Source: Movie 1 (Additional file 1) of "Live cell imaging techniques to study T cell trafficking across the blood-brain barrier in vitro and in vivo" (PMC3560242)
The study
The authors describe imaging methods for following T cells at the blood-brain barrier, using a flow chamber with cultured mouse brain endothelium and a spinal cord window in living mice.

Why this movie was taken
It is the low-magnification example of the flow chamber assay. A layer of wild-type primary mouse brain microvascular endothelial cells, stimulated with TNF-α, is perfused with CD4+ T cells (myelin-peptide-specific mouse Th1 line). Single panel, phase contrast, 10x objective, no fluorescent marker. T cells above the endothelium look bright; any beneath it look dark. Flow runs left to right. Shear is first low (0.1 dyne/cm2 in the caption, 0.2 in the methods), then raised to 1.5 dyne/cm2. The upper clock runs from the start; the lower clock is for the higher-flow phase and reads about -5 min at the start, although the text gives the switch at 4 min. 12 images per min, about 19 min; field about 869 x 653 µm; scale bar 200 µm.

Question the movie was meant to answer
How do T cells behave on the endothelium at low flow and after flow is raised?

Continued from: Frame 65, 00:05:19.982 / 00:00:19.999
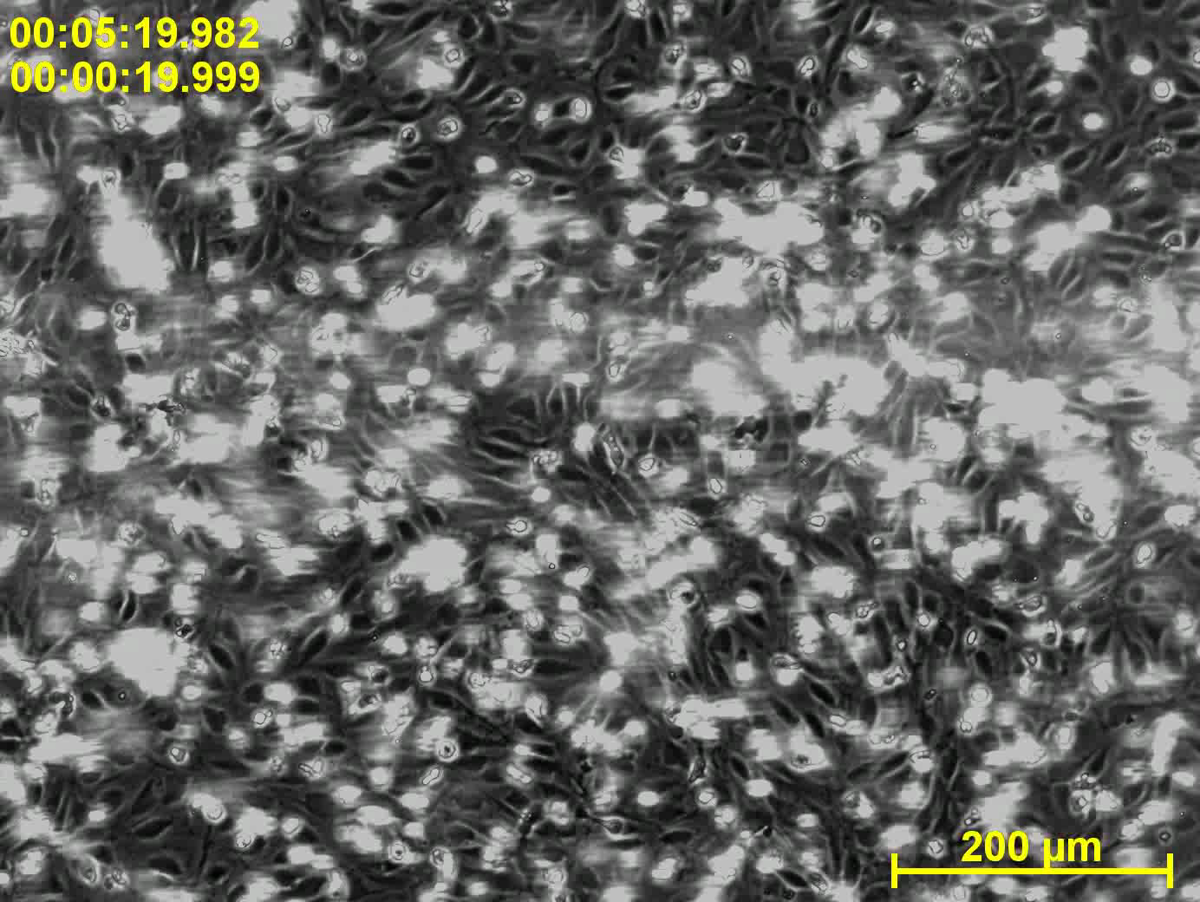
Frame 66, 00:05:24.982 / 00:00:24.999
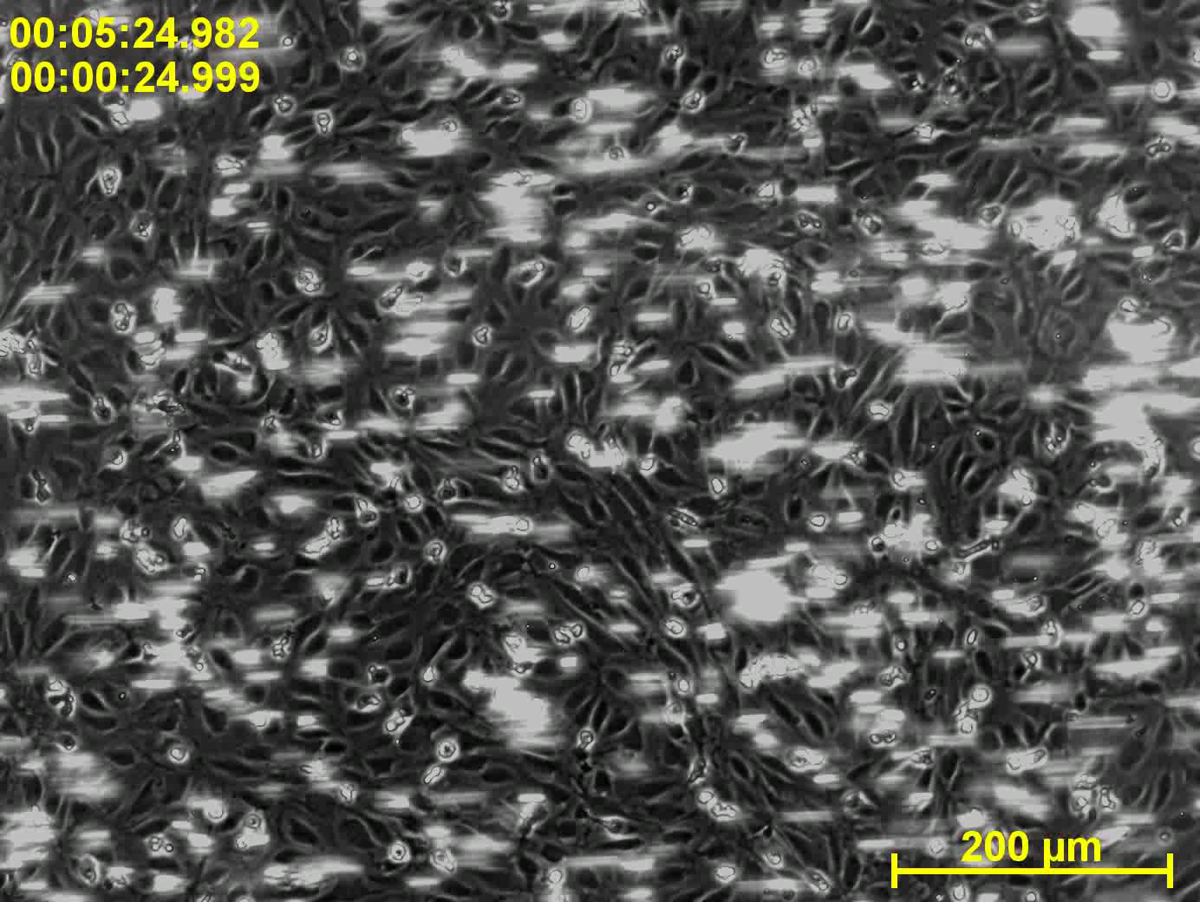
The T cell wave is thinning and the flow carrying it has picked up again, while the arrested T cells remain in place. Passing cells that looked compact 5 s ago now draw horizontal streaks several cell widths long, including those near the endothelium, which supports a brief dip in flow followed by recovery. The bound cells have therefore met a fluctuating load, and many still sit where they did before, both round and flattened. Their integrin bonds have probably withstood the renewed pull as well.

As the veil lifts, many sharp, unsmeared T cells appear between the streaks. Some were hidden earlier, but others may have been captured during the slow moment, when contacts lasted longer; whether they stay will decide. A few lobed groups also look sharp near the surface, possibly clumps that have touched down or passing cells overlapping bound ones.

The endothelial sheet reappears without an obvious gap. Directed crawling and crossing cannot yet be identified.

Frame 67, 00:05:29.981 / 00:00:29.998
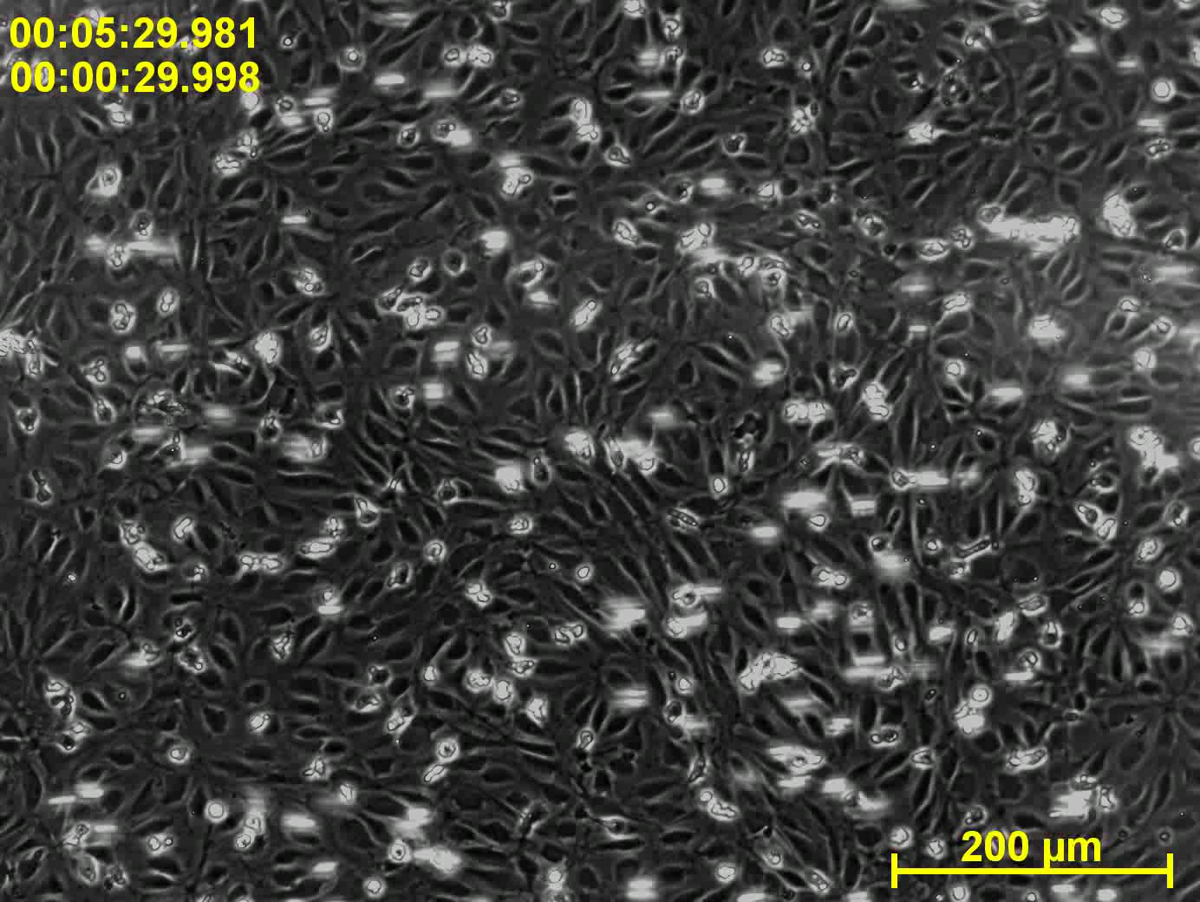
The T cell wave has largely passed, exposing an endothelium that carries many bound T cells despite the restored flow. The broad, blurred streaks have nearly gone. Most remaining passers leave short, fairly sharp streaks, as expected if the tail consists of slow cells near the wall, although another dip in flow is possible.

Many round and flattened T cells keep their places, so their bonds have held through the fluctuation. A large lobed group that looked sharp 5 s ago is still at the same spot, favouring a clump that has touched down over passing cells that overlapped. Other sharp cells, including some beside bound ones, occupy previously clear places. They probably arrived recently, perhaps slowed by their neighbours, but their hold is untested. Part of the bound population may therefore come from the wave, so cell number alone no longer measures resistance of the low-shear arrivals.

The endothelial sheet looks continuous. Crawling and crossing are not yet evident.

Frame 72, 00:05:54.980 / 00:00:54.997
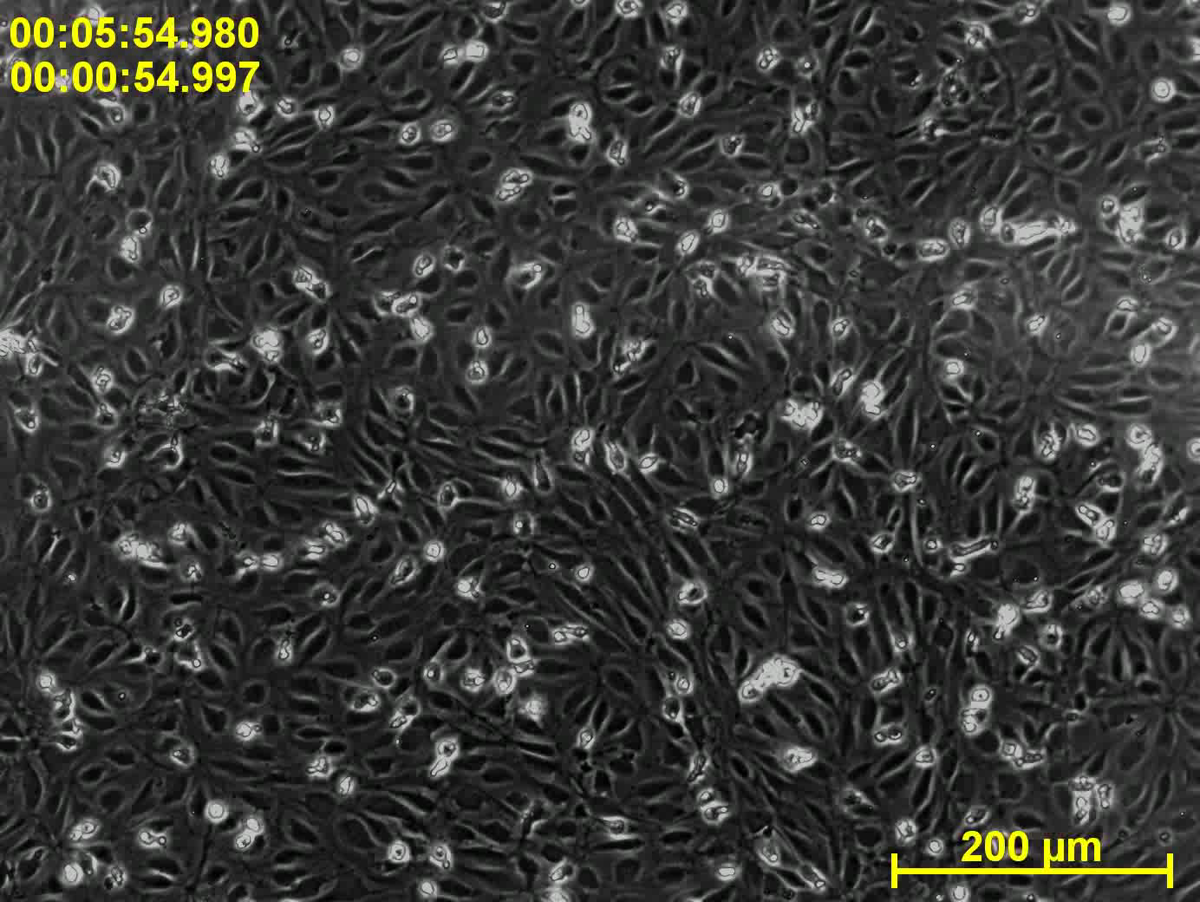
The T cell supply has almost stopped, leaving a bound population that holds with little turnover. The passing cells are nearly all gone by 35 s on the lower clock, with only an occasional one afterward, so the wave was a finite pulse. With the view clear, most T cells, round or flattened, single or grouped, keep their places for the next 20 s. Many sharp newcomers stay too, so some contacts made during the wave have become arrests, though a few cells leave or shift.

The large clump stays anchored while its ragged, fan-like outline draws into a compact arch. Probably the flow and T cell-T cell adhesion rearrange its members, with some held to the endothelium and others to each other.

Shifts are mostly under a cell width, so directed crawling is not shown. From other work, T cells crawl several micrometres per minute, so 25 s is too short to exclude it. A few cells have dark centres within bright rims, perhaps from flattening; none is clearly crossing.

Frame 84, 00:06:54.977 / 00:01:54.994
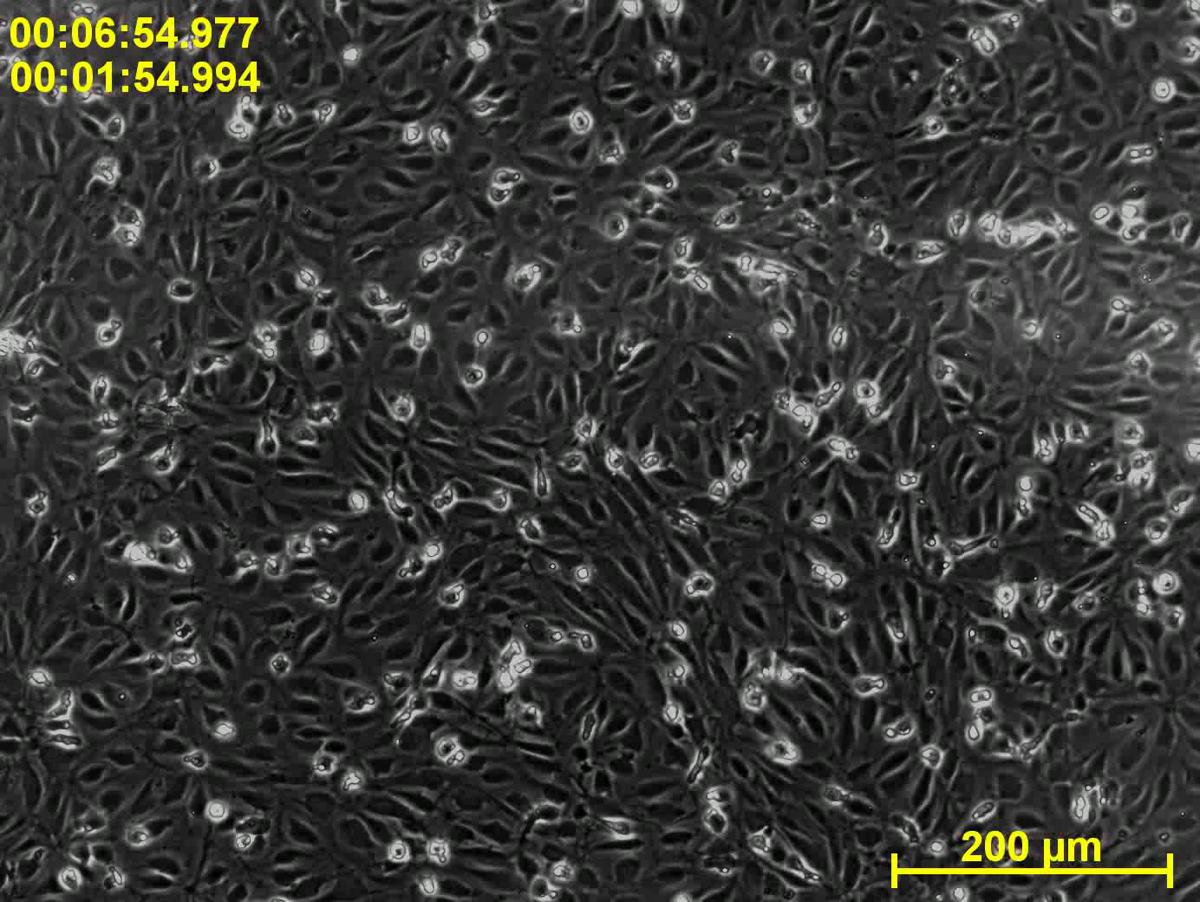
The T cells are moving from holding on to remodelling their contacts, and sustained displacement now favours crawling. Most shift only about 3 µm over this minute, but roughly a fifth move more than 6 µm, about two thirds of a cell width, and of these more go upstream against the flow than downstream. Drag alone could not push cells upstream, so they are probably pulling themselves along by turning over integrin bonds and pushing out actin at the front.

Shapes change too: more cells look irregular, with dark centres and uneven rims, and toward the downstream side of the field one grows a thin process several cell widths long. It could be a trailing tail or a drawn-out tether. Many round cells barely move, so the response is still uneven.

The large clump loosens in place, mostly between about 1 min 5 s and 1 min 30 s on the lower clock. One member rounds up at its edge while others lose brightness where they sit. No member is seen being carried away, so spreading of its cells on the endothelium probably explains the dimming better than wash-off. Most bound cells remain, and none clearly crosses.

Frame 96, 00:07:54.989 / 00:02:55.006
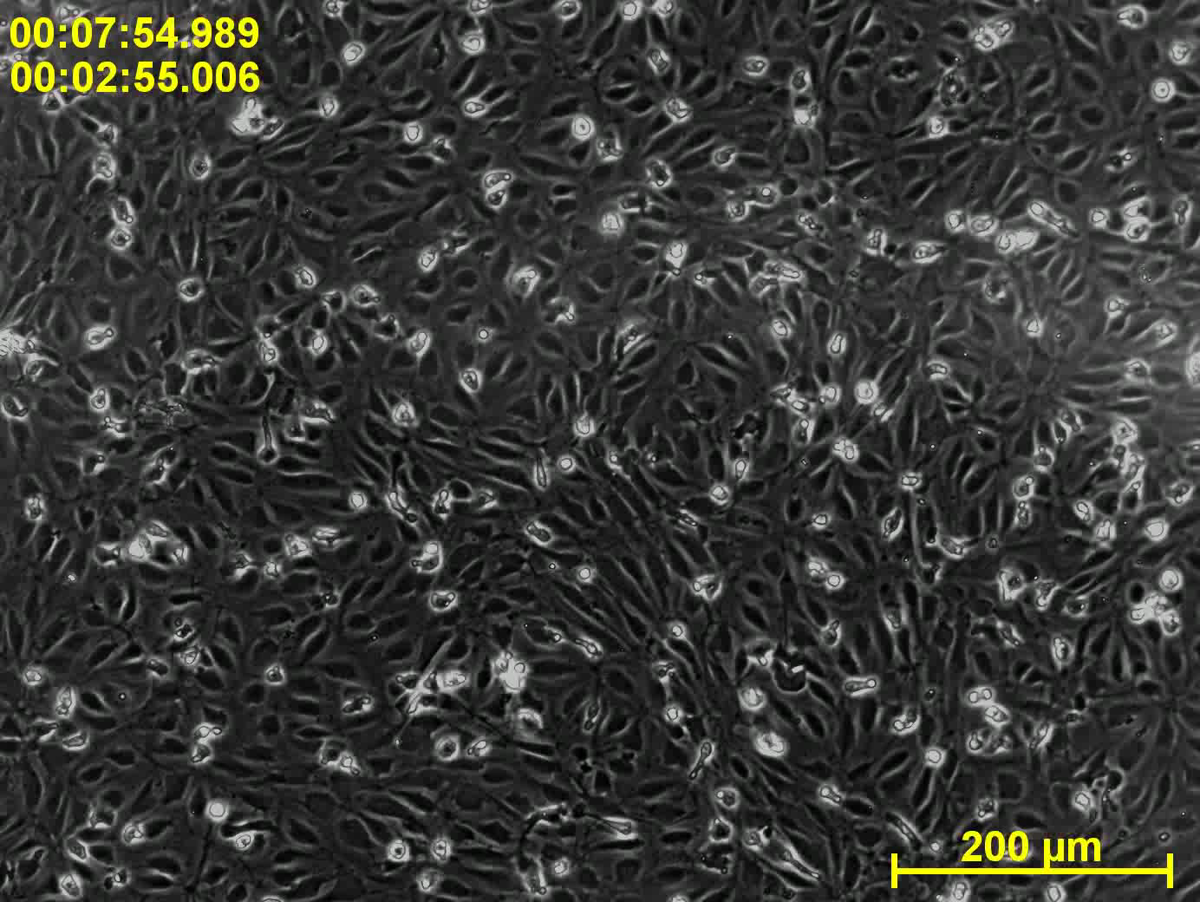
The T cells are crawling more clearly, and the first ones now probably slip through the endothelium. In the downstream half above mid-field, a round, bright T cell shrinks to a bright point between about 2 min 5 s and 2 min 45 s on the lower clock, while a dark body of about its own size grows right beside it. The old clump's remains show the same exchange: one bright member fades from 2 min onward as a dark crescent spreads from its edge to about 25 µm wide.

This matching loss above and gain beside fits diapedesis, in which a cell pushes its body under the layer and draws in the rest last. From other work, T cells flatten once confined beneath endothelium (PMC5810271), which would explain the crescent's width. A local endothelial gap would not account for the vanishing T cell, though depth is not measured.

Elsewhere about a quarter of the cells I can follow shift more than 6 µm, with more moving upstream than downstream, while round neighbours stay fixed. The row of T cells near the downstream edge separates; one of them draws out obliquely to about 40 µm, while the cell with the thin process pulls it in. New arrivals are almost absent.

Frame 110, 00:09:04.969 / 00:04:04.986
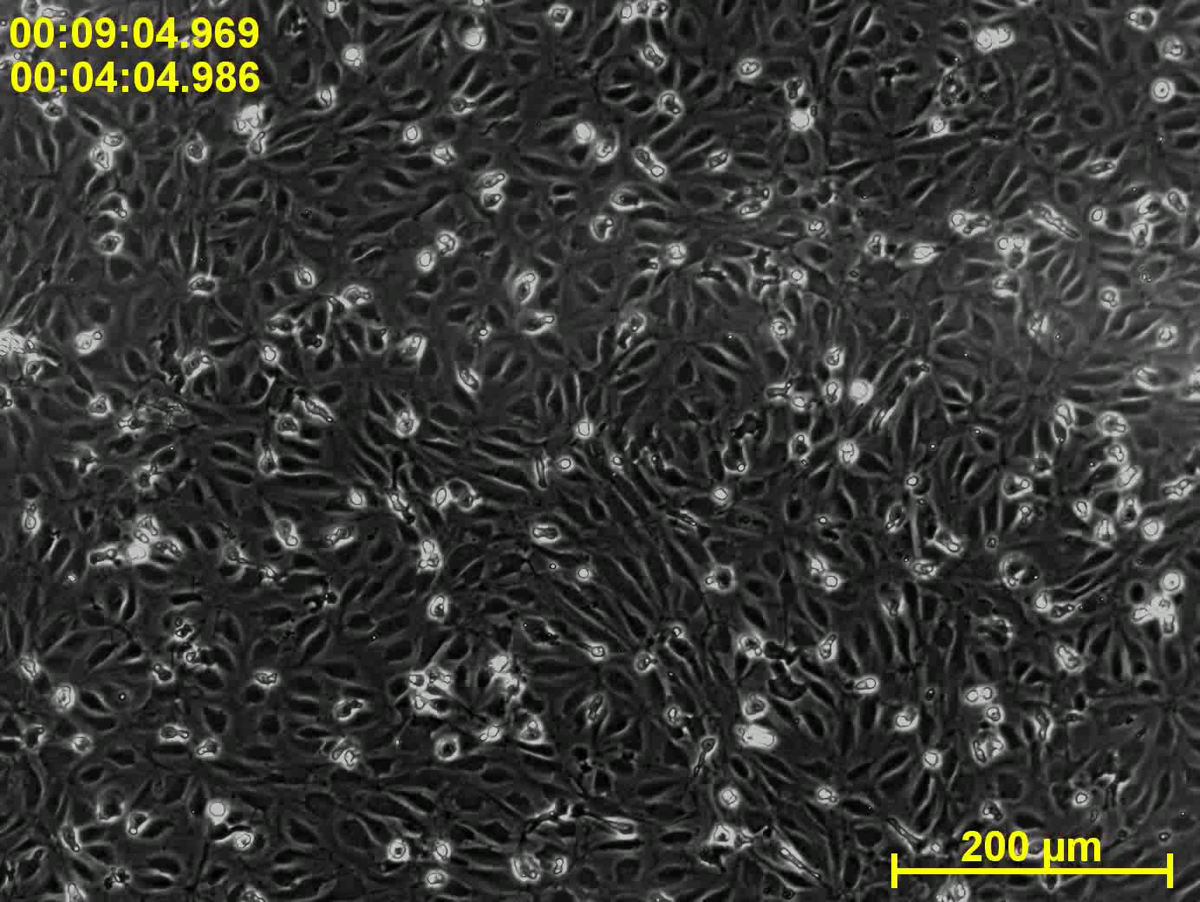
The T cells keep crawling and changing shape under flow, and single cells continue to give way to dark bodies, as expected if crossing goes on a few at a time. In the downstream half above mid-field, another bright T cell, already reduced to a small point at the start, leaves only a dark streak by about 3 min 30 s on the lower clock. The dark body that formed close by earlier stays and becomes more lobed.

The dark crescent at the old clump also persists, and a second dark body takes shape beside it, with a bright wedge between them that narrows. These bodies keep changing shape but do not brighten again. That argues against fixed holes and fits T cells spreading between the endothelium and its support, although an endothelial edge remodelling around a small gap could contribute.

Other T cells stay bright. About a quarter of those I can follow move more than 6 µm, somewhat more of them upstream than downstream, while neighbouring round cells stay put, so each probably steers by its own actin protrusions and integrin turnover. In a small group upstream of mid-field, a needle-like extension is lost as the members become separate, compact cells; the long oblique cell near the downstream edge keeps its shape. A few cells have dark bodies inside unbroken bright rims and are more likely spread on top.

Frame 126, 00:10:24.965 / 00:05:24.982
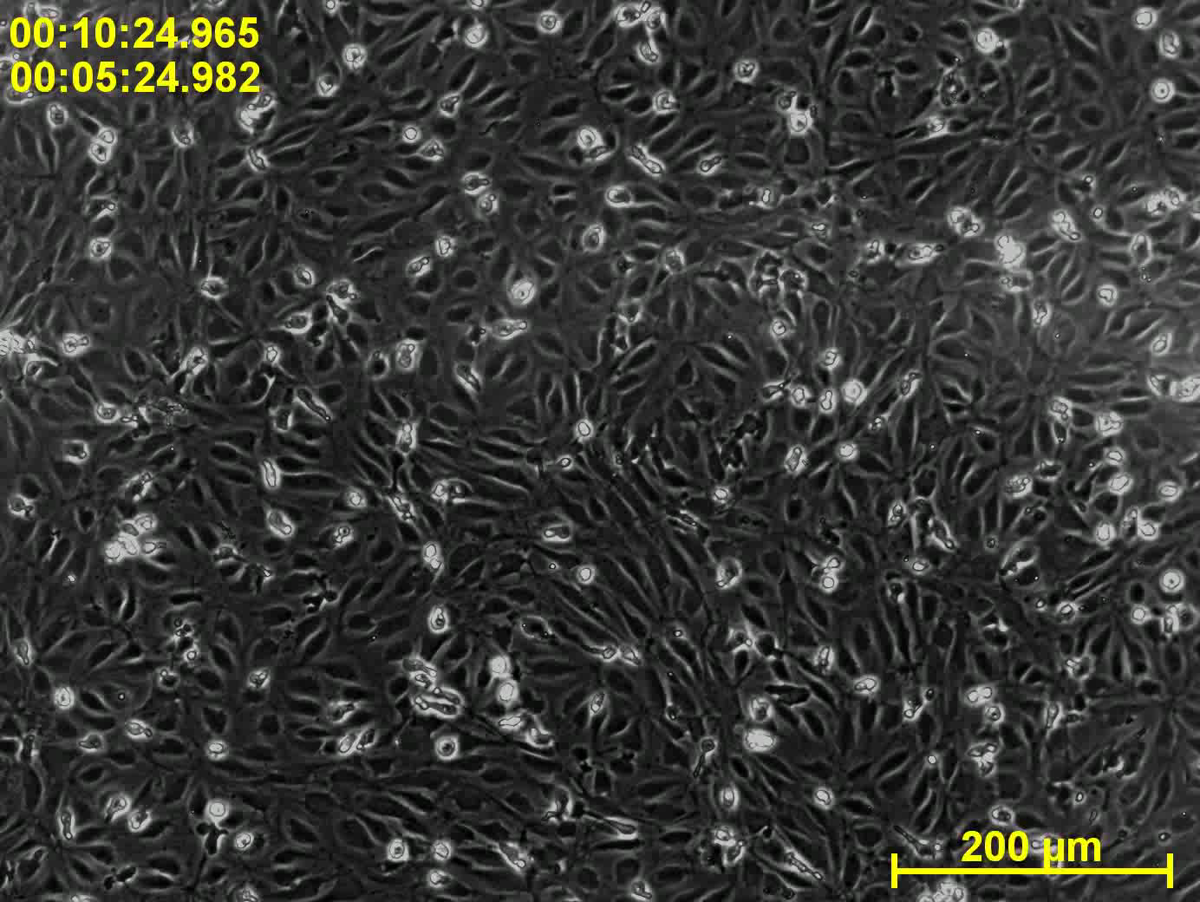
The T cells are crawling, reshaping and probably still crossing under steady load. In the downstream half of the field, a bright T cell dwindles to a point between about 4 min and 4 min 45 s on the lower clock, while a dark body grows beside it and then stays dark. In the upstream half, below mid-field, a dark body next to a round bright T cell bends, turns and splits into lobes without gaining a halo. It moves like a cell rather than a hole, probably a T cell already beneath the layer.

Loss of brightness alone still does not show crossing. One T cell upstream of mid-field is dark in its middle but keeps a complete bright rim as it slides about one cell width across the flow, so it is probably flattened on top. A neighbour that had broadened and dimmed becomes a brighter, narrower oval, as expected if actin protrusion alternates with contraction.

Crawling speeds differ widely. Two T cells in the upstream half travel roughly 20-30 µm upstream in these 80 s, whereas many round neighbours stay fixed. From other work, ICAM-1 rather than VCAM-1 supports such movement against flow (PMC10204262). In a group upstream of mid-field some T cells lengthen side by side, and the long oblique cell near the downstream edge shortens to a compact body.

